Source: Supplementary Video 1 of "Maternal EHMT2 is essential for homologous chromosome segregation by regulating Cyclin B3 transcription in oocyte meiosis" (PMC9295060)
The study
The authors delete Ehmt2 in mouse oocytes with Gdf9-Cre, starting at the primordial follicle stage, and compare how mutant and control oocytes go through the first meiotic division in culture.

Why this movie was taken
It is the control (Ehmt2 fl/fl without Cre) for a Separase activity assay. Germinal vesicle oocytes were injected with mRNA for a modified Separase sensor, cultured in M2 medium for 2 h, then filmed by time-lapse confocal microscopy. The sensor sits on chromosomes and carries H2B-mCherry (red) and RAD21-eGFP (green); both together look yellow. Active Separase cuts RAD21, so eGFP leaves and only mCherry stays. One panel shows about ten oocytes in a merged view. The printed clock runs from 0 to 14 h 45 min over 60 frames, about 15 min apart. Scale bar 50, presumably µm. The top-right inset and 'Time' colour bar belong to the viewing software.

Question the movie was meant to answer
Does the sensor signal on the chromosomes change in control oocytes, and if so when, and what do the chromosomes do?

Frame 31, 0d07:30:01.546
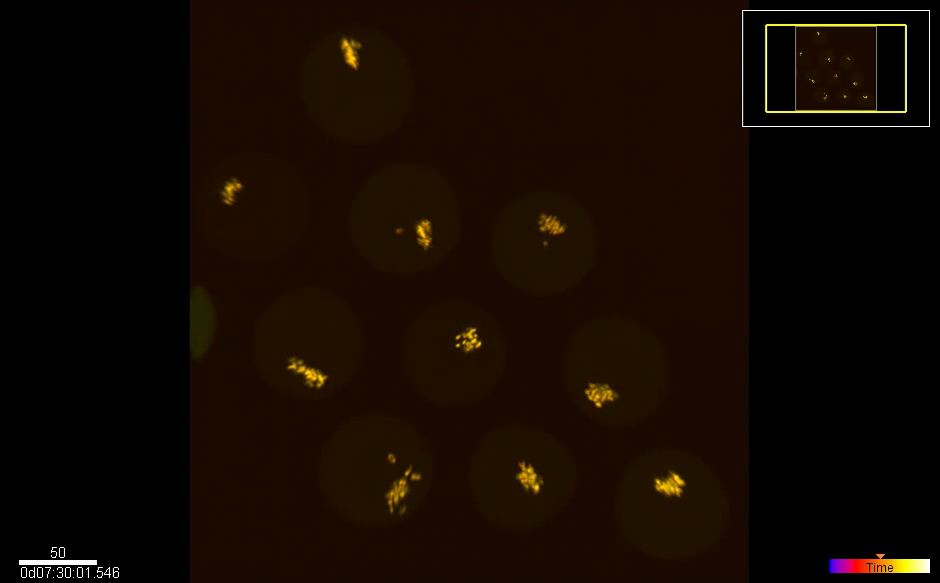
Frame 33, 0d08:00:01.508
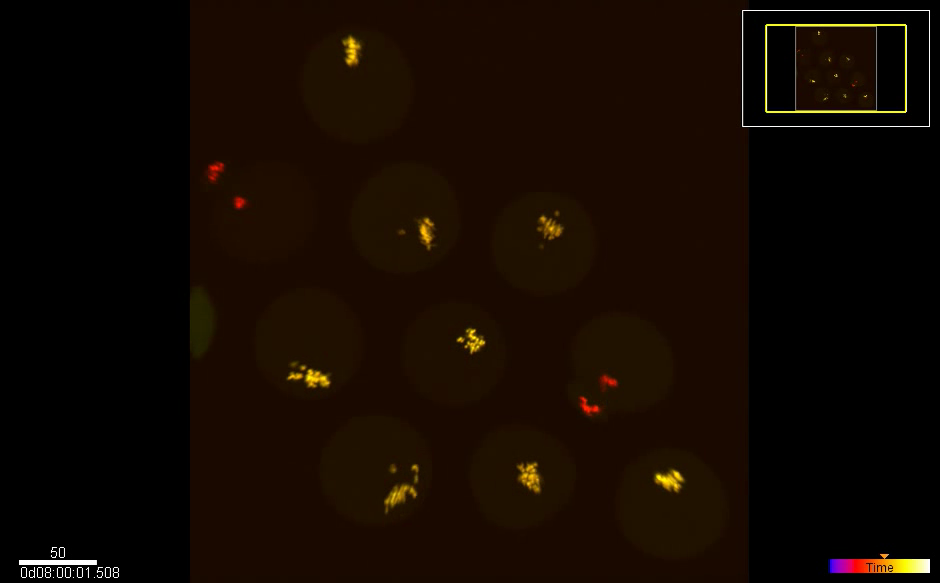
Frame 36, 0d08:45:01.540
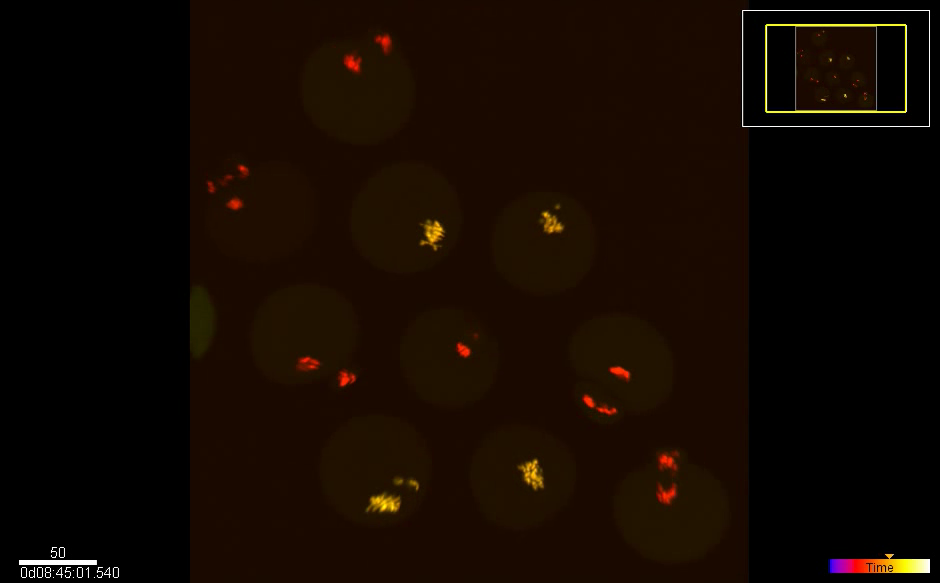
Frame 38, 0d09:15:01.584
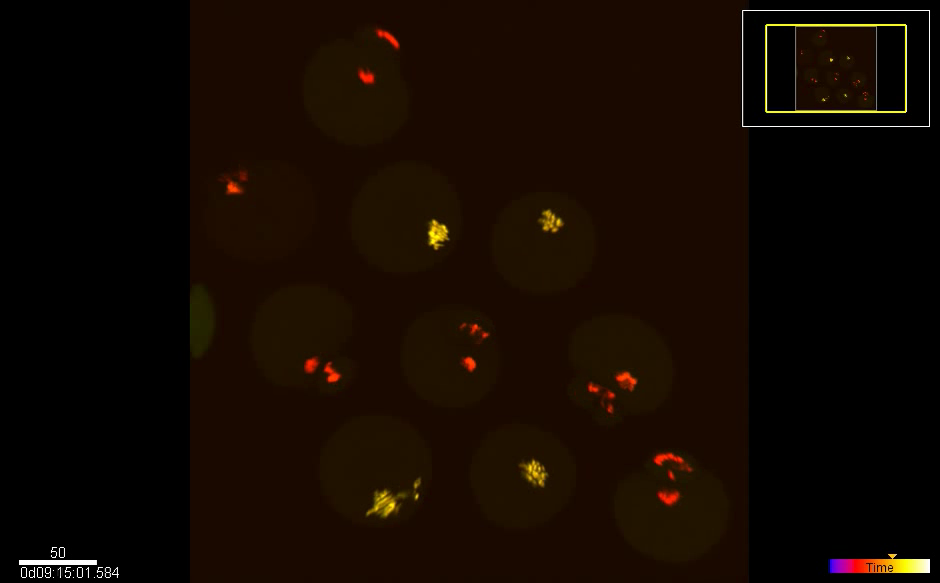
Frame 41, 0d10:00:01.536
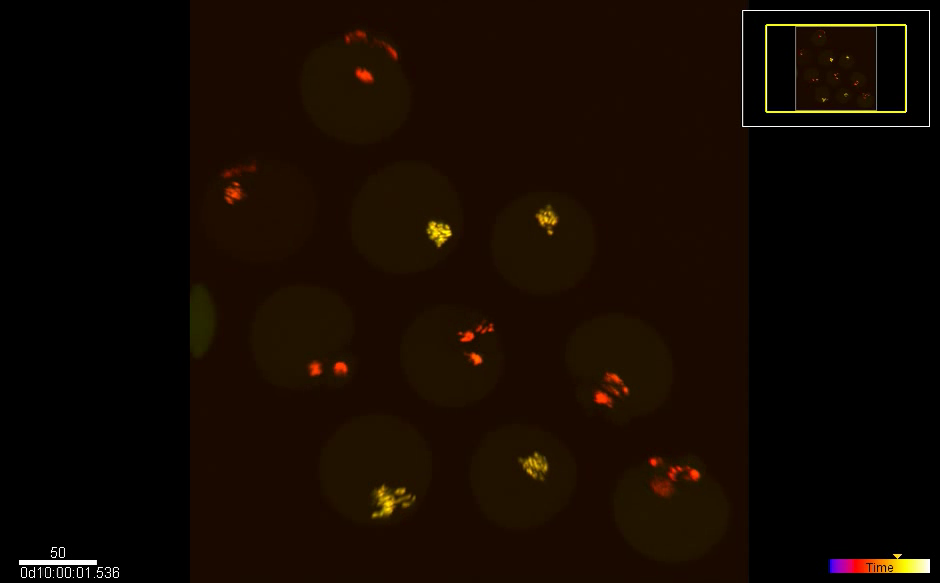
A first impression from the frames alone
Oocytes with obvious stray bivalents just before the first Separase switch all delay, although strays do not block the switch permanently. At 7 h 30 min, three oocytes have bodies clearly off the plate. None of them is among the six that cut the sensor between 7 h 45 min and 8 h 30 min. The right second-row one cuts at about 10 h 15 min, the lower left at about 11 h 30 min, and the second row's middle one never does. The six prompt oocytes show no comparable far stray, although the central one is loose. Timing is therefore not simply uncoupled from alignment. Displaced bivalents coincide with a delay of 2 to 3 h or more, and the switch then fires in two oocytes with a bivalent still displaced. This would fit a weak spindle checkpoint that slows APC/C and is then overridden. The second row's middle oocyte gathers its stray by 8 h 45 min and still does not switch, and the fourth delayed oocyte, the lower middle one, has no obvious stray, so a second cause is needed.

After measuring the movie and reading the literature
Stray chromosomes accompany late separase firing, in few oocytes
In one movie of ten control mouse oocytes, all three with a chromosome pair clearly off the plate just before the first oocytes divided were late or never switched, but so was a fourth without one, and the sample cannot show that strays cause the delay.

What is missing comes first. Blind 3D scoring, timing from nuclear breakdown, more controls, checkpoint staining and MPS1 inhibition could not be run on this material. What follows is an association in one movie.

Before homologous chromosomes part in the first meiotic division, the paired chromosomes (bivalents) gather on a plate and Separase is released. Whether a bivalent off the plate delays that release in mouse oocytes is an old question, mostly answered "hardly".

The pixels support the observation. Six of ten control oocytes lose the green sensor half at 7 h 45 to 8 h 30, one of them only part way at 8 h 30. Two switch at 10 h 15 and 11 h 30; two have not switched by 14 h 45. At 7 h 30 three oocytes have a body 8.4, 4.9 and 8.6 um from the main mass, and 3 of 3 are in the late group; of the seven with no gap, six are prompt and one never switches. The bodies last ten or more frames and carry intact sensor in roughly bivalent amounts.

Several measurements cut against a strong claim. The rank test gives about 0.03 only at frames 28-31, a window chosen after the outcome. The left oocyte, among the first to switch, had a stray 4.9 um off about three hours earlier. The centre oocyte, also prompt, has a body 6-7 um off at frame 29 at stricter thresholds, and the third-row left one has bodies 2-3 um off just before it switches. At the strictest threshold two of the three strays are too dim to count. A bivalent is clearly displaced at the switch in one of two late switchers; in the other the far strays had rejoined an hour before.

The checkpoint reading is untested, and two oocytes resist it: one gathers its stray at 8 h 45 and stays uncut for six hours, another is compact and never cuts. A visible stray is neither necessary nor enough for lateness. Slower or poorer oocytes with both unstable plates and late activation explain as much, but I found no shared cause: sensor amount and position do not separate the groups.

No companion movie can test it: 0 of 7 mutants switch, and the securin movies lack chromosome label. Figure 3 shows one prompt control, and the text and supplement passages read mention no late ones. The nearest opened paper, PMC6416240, already describes misaligned bivalents in control oocytes close to anaphase. What is left as new is 3 of 3 in one movie.

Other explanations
(1) Weak checkpoint slowed by displaced bivalents, then overridden (first reader): about 0.22. For: direction fits in 3 of 3; B clears its early stray and is prompt, as this model allows; H switches with a body still detached; one bivalent can delay cyclin B1 loss in halved oocytes (PMC3220673); tensionless chromatids delay polar body extrusion 2-3 h in a checkpoint-dependent way (PMC3898714). Against: C and I; E and F switch promptly with loose bodies; D's far strays rejoin an hour before it switches; no checkpoint protein imaged.
(2) Chance in ten oocytes at a selected frame: about 0.18. For: p 0.03 only at the chosen end; without D, 2 of 2 strays in the late 4 has probability 6/45 = 0.13 (arithmetic). Against: strays last 10-15 frames.
(3) Projection or threshold artefact: about 0.05. For: depth hidden; C and D vanish at high thresholds. Against: bodies seen by eye in consecutive frames with both fluors.
(4) Long waiting at metaphase sheds bivalents: included in the best guess as a form of plate instability, but strays appear by frames 25-26, before any oocyte has switched, so waiting beyond the normal time cannot be their origin.

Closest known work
Nearest opened: PMC6416240 (Levasseur 2019). Same: control mouse oocytes with chromosomes off the equator in late meiosis I (nearly half at the start of cyclin B1 destruction, citing Lane 2012), often fully congressed only 1 h before anaphase. Differs: cyclin B1, no per-oocyte link of strays to Separase timing in the passages read. Left as new: only that 3 of 3 stray oocytes in one movie switched late or not at all.
PMC3898714 (opened): weak checkpoint response to misaligned bivalents; 2-3 h delay after engineered loss of cohesin. Same size of delay; all chromosomes engineered.
PMC3220673 (opened): one bivalent delays cyclin B1 loss in halved oocytes; not a displaced bivalent in an intact set.
PMC12017502 (opened): similar H2B-mCherry-Scc1-eGFP sensor and chromosome spread before polar body extrusion; aligned to extrusion, no spread-versus-switch comparison in the passages read.
PMC12457643 (opened): Kif11 deficiency gives misalignment and delayed or blocked anaphase; genetic.
PMC5733479 (review, opened): oocyte checkpoint "rather leaky".
Not read: Lane 2012, Gui and Homer 2012, Sebestova 2012 (PMC3442912 not in the open collection). Their titles, that alignment does not predict APC/C timing and position is uncoupled from checkpoint signalling, speak against a causal reading.

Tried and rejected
Sensor amount (total red, p 0.18-0.76) and chromosome position (p 0.09-0.82; I is unusually central, 5.9 um at frame 31): neither separates late from prompt. Spread radius (p 0.02-0.03 only at frames 16-17) and plate thickness (0.01 at frame 23, 0.02 at 30): not sustained. Largest distance from centre: 0.02 at frames 30-31, 0.06 or more earlier, so it agrees with the gap only at the chosen end. Gap as an early predictor: p 0.06 or more in frames 1-27; B, E and I all have gaps near frames 20-22, and of these B and E are prompt. Mutant movie as replicate: no oocyte switches (its near-zero minimum ratios occur in all seven oocytes while the sampled values stay at 0.57-0.85, so I read them as a bad frame; that frame was not inspected). Securin movies: no chromosomes labelled. Searches 19-22, 25-28, 31-32 found no paper plotting stray distance against Separase switch time per control oocyte; paywalled papers may.

